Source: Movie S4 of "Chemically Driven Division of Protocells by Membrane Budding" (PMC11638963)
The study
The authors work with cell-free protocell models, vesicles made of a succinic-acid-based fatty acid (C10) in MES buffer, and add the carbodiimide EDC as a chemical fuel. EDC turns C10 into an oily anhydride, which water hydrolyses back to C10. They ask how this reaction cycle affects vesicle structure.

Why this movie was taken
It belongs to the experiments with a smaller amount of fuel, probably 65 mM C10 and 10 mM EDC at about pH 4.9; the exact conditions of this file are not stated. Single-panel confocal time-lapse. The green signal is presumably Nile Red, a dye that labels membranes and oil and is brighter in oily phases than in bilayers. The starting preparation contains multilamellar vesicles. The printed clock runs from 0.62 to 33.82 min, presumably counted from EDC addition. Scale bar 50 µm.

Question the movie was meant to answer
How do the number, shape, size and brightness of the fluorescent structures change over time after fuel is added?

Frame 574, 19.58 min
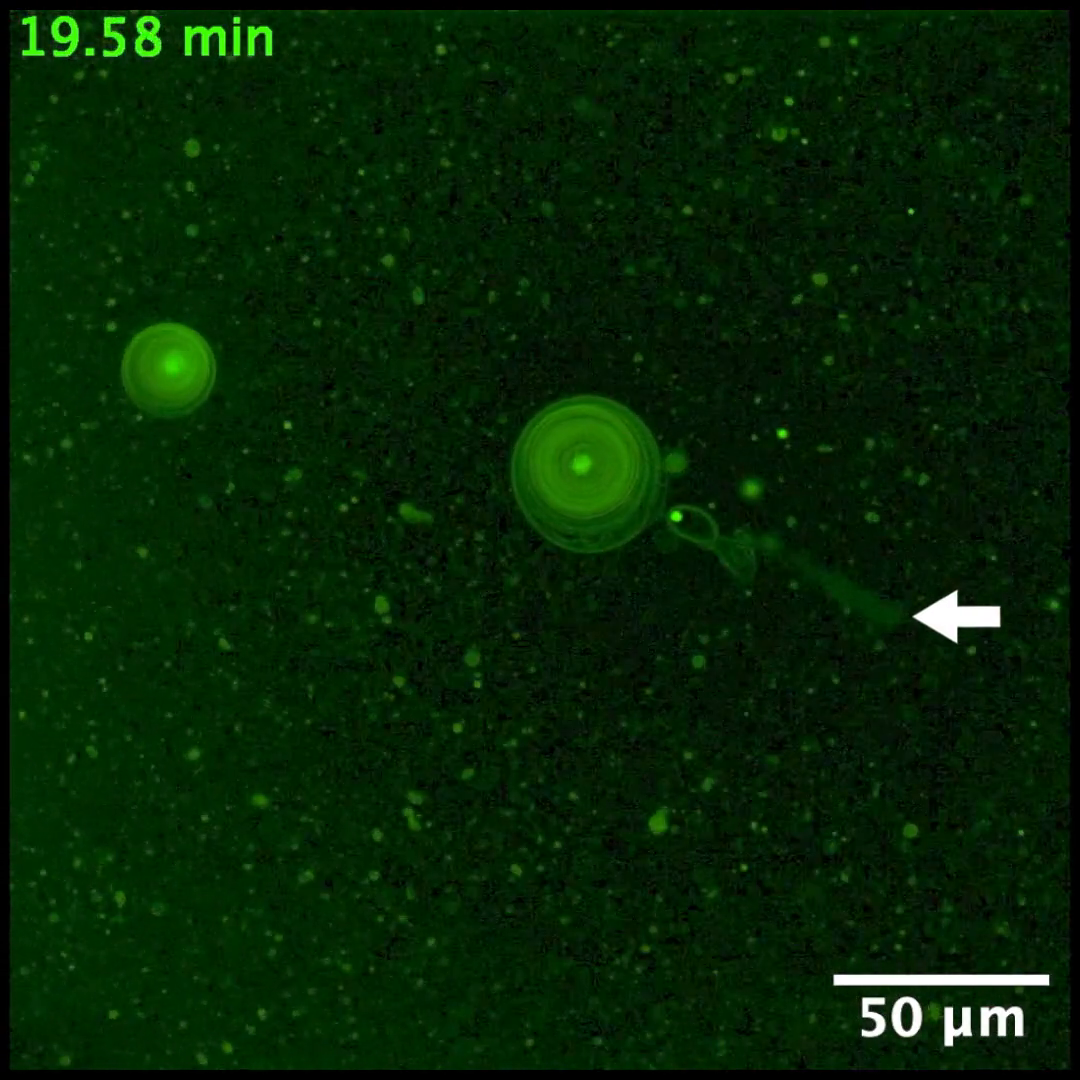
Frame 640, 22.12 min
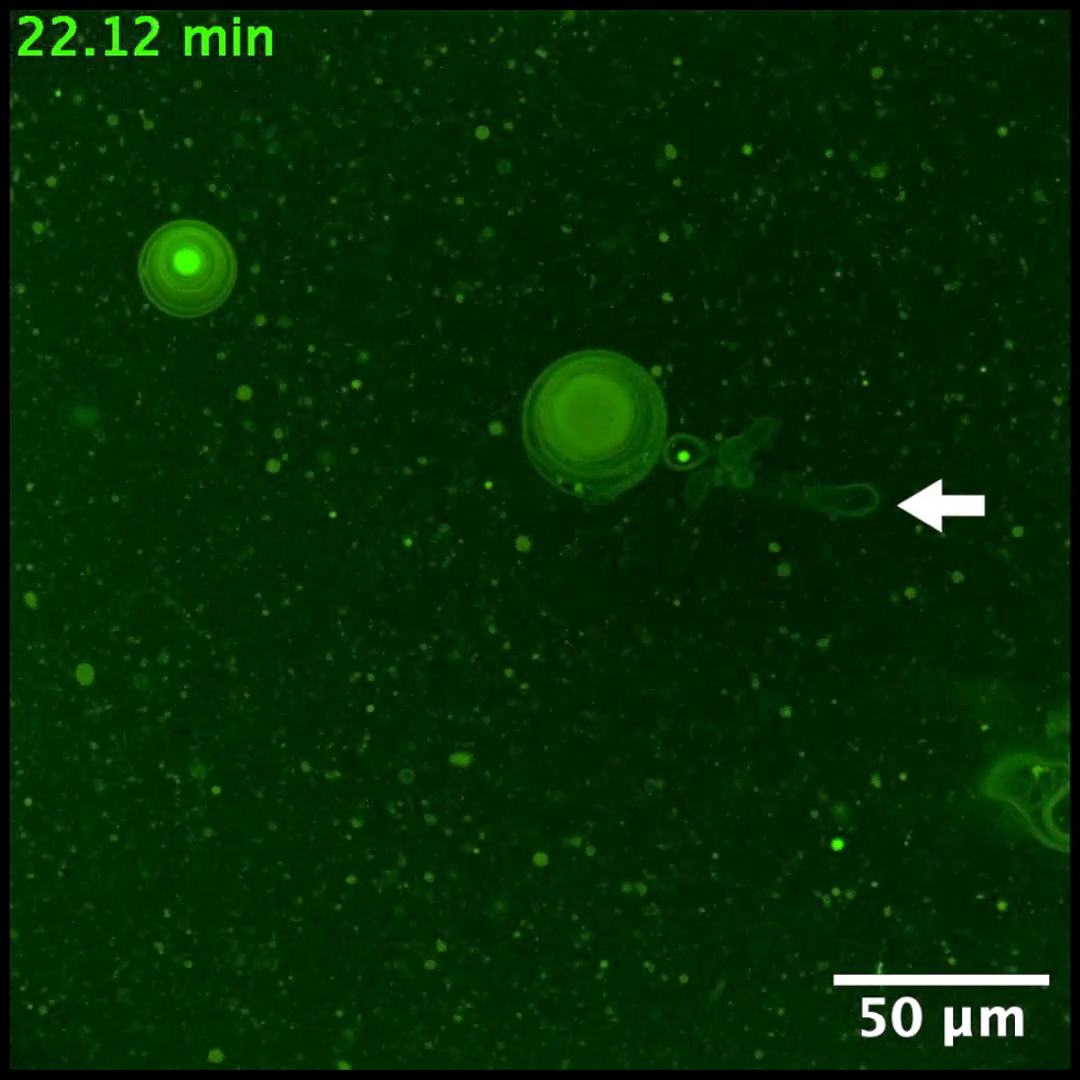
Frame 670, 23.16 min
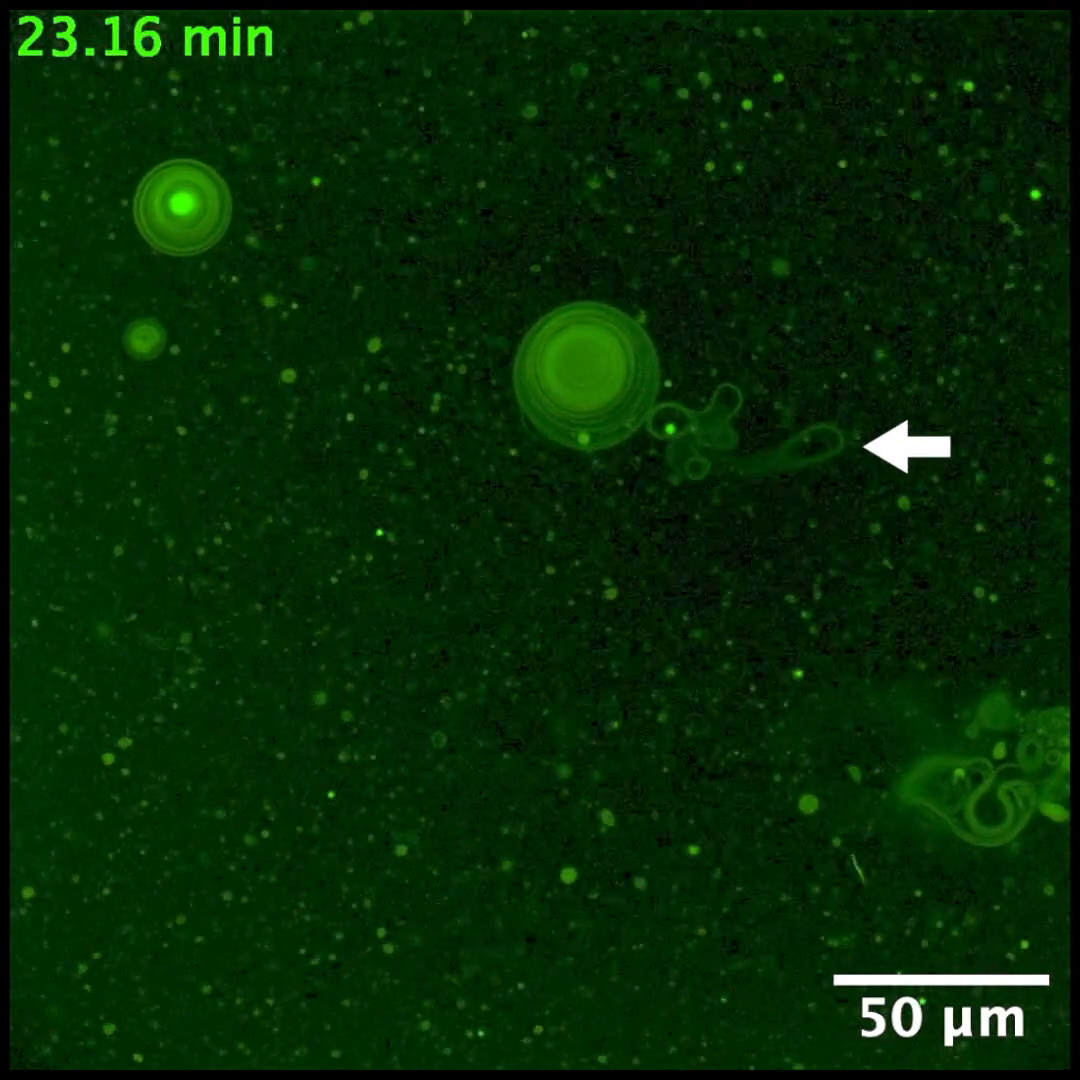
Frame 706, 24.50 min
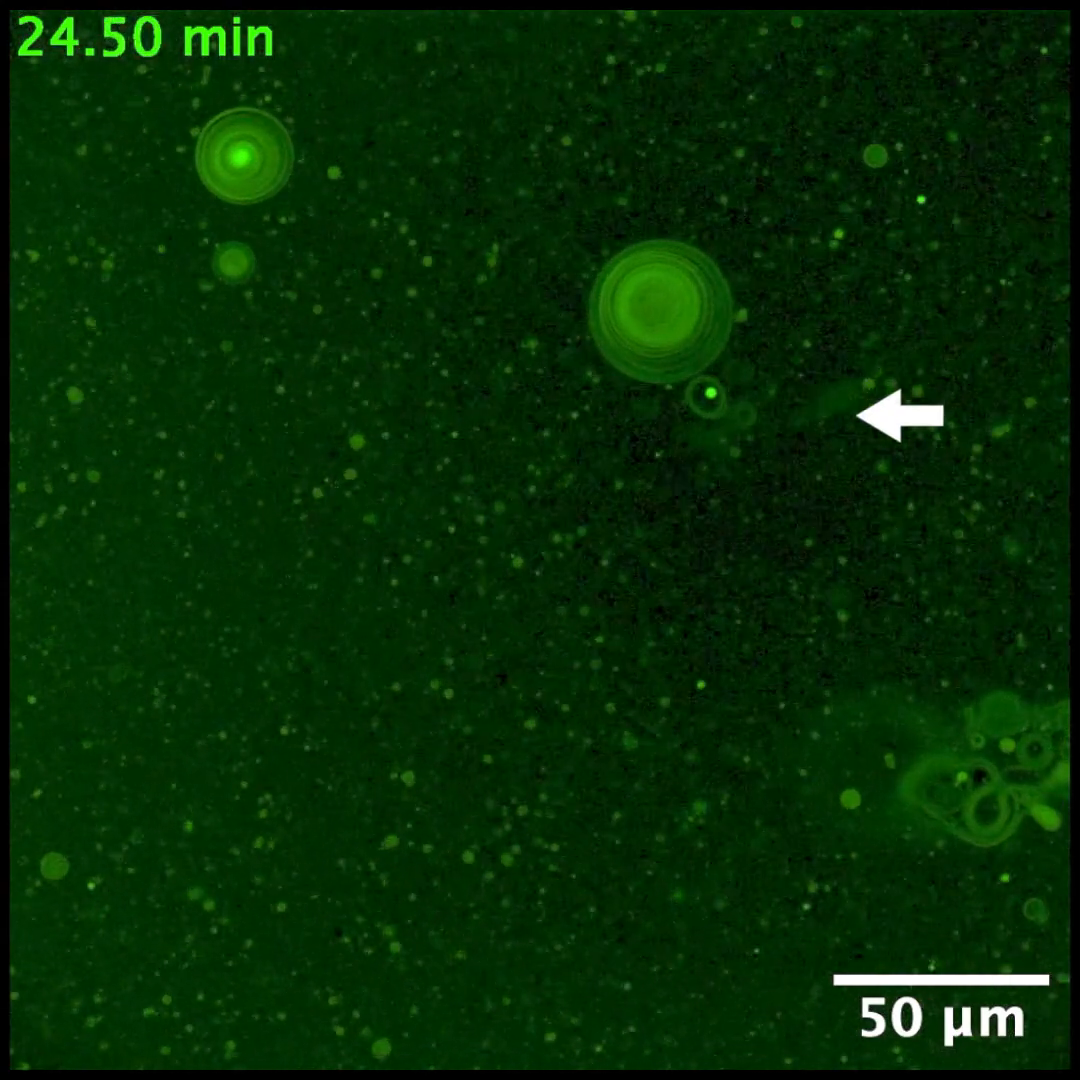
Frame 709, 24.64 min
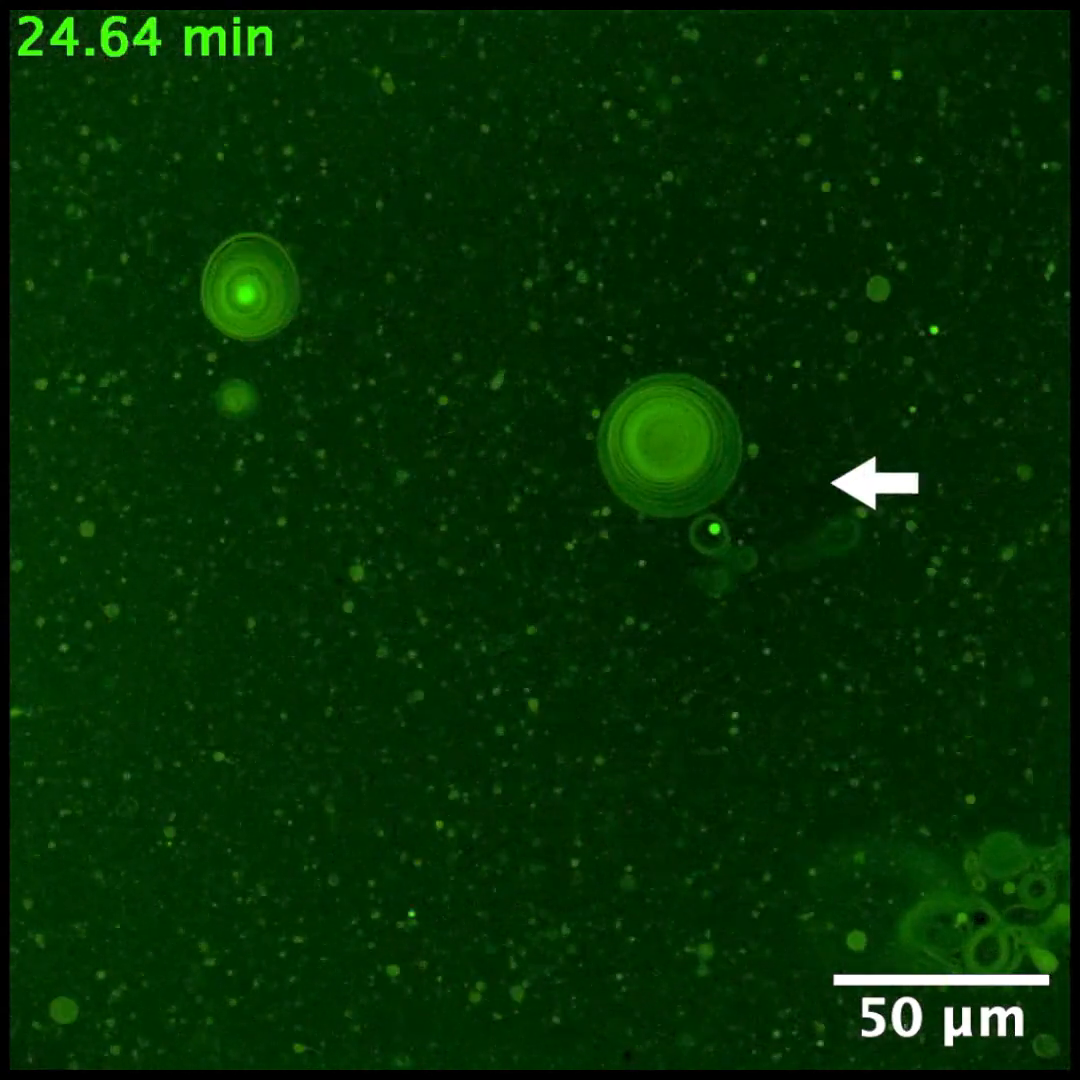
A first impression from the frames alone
Bright droplets occupy the neck and end of membrane tubes, as if tubes were growing from or pinned to oil. Seen: a bright body marks the tube neck (frames 522, 547, 598). Another caps an arm, with thin walls running straight from it (frames 827, 853, 904). Both keep their places on the tail whenever in focus. The neck body looks large and very bright at 17.6-20.5 min but small and weak at 27-30 min. Inference: hydrolysis at the droplet surface could deliver C10 into an attached bilayer, so the droplet shrinks as tube area grows, or oil may simply collect at highly curved junctions. Focus could explain the apparent shrinkage, and a compact vesicle could mimic oil.

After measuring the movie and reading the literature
Bright droplets sit on one membrane tail
In one movie, two very bright, possibly oily bodies stay attached at a junction and an arm end of a membrane tail on an artificial cell and look smaller later, but whether they feed the tail's growth is not shown.

The tests that would decide this, namely oil identity, droplet volume in 3D and true membrane area, cannot be run on this single-plane, single-colour, saturated movie. What follows concerns one tail.

In this fuelled fatty-acid system a large multilamellar vesicle carries a long membrane tail. The first reader saw bright bodies at its neck and arm end and suggested that tubes might grow from them. The placement is seen: the neck body is confirmed in 41 frames and the end body in 20, and frame 765 shows both on one continuous tail. It is not universal. A third body moves inside the loop, and in some frames (497-507, 715, much of 769-817) the membranes nearby are visible while the neck is dim. Height differences could explain that, but are not measured.

The late shrinkage is suggestive only. In frames with an equally sharp edge the neck body is 15.6 px on average early (14 frames) and 12.2 px late (3 frames), the end body 20.2 px (6) and then a flat 17.4-18.0 px (13), while the loop body, used as control, also declines about 8%. Saturation and a five-minute gap in tracking remain.

Growth from the bodies is not supported, and not ruled out. The neck-to-tip tube lengthened about 6% in projection at 17-21 min and was shorter at 26.7 min, when the neck body was smaller (26 frames). Against my reading, the arm between the two bodies was about 50 px at 20 min and 104 px at 26.7 min, as growth would predict; it then shortened to about 53 px by 30.3 min while the end body stayed constant. Tilt and bending can do this. In movie S3, at the same stated conditions, one comparable tail has no comparable saturated body in 12 frames viewed, though in another colour display; one arm-end blob there later resolves as a ring, so a compact vesicle can look like oil.

The source paper reports elongated membranes attached to oil at 23 mM EDC and proposes local hydrolysis as the source of new membrane. Its figures of the 10 mM experiment, Fig 2A and S16, do not comment on such bodies. Its kinetics put bulk anhydride near zero by about 30 min, so the flat, bright end body is protected oil or something else. Oil droplets bound to vesicle bilayers are known for triacylglycerol.

My reading, about 50%: residual oil rides on a tail made mainly from the mother's membrane. Merocyanine-540, which by the Fig S8 caption labels vesicles but not anhydride droplets, with z-stacks at lower gain, would test it. Modest interest.

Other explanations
1. Droplet hydrolysis feeds the attached membrane: about 15%. For: apparent shrinkage, longer arm at 26.7 min, and the paper's general mechanism. Against: the A-tip tube is not longer at 26.7 min; the arm shortens beside a constant B; 1 S3 tail without such bodies.
2. Dense multilamellar or collapsed vesicles, not oil: about 25%. For: one arm-end blob in S3 later resolves as a ring; the second vesicle keeps a saturated core to about 32 min; B stays bright past the anhydride lifetime; a free sphere in S1 persists to 46 min. Against: no ring seen in A or B in any sharp frame, though saturation could hide one.
3. The shrinkage alone is optical or a changed identity: about 40% (overlaps the others). For: only 3 late sharp A frames, saturation, a 5-min gap, about 8% decline in the control C. Against: A falls 22% and B 12%, more than C.
4. Chance overlap of free specks: under 5%; both bodies keep their tail positions for minutes.

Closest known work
Nearest opened: PMC11638963 (source): attached elongated vesicles arising from oil at 23 mM. Left as new: only the position and apparent size of two discrete bright bodies on one 10 mM tail. PMC11267425 (opened, passages): triacylglycerol droplets held in or on giant-vesicle bilayers and causing curvature; inert oil and phospholipid, no fuel. By abstract only: PMC8607435 (heat-driven membrane-to-oil transition and daughters), PMC9224789 (budding review). Six searches gave no closer match; they cover titles and abstracts of open papers only.

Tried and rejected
A nearest-blob tracker lost A after frame 529 and B after 885 because of drift; replaced by hand-confirmed positions. The second-vesicle core ranged 16-27 px with focus, no usable trend; the mother diameter there is threshold-dependent and unused. The S1 free sphere read 69 to 79 to 70 px in display-scaled colour: evidence of persistence only. The S2 spheres fell below a fixed threshold late, which mixes dimming and shrinkage; they may shrink, so this was not used either way. Integrated intensity was rejected because of saturation. My earlier draft said A was bright in every sharp frame, that C had no trend, and counted seven searches; the frames and numbers above correct this, and it left out the early A-B arm lengths, which go against the passenger reading.

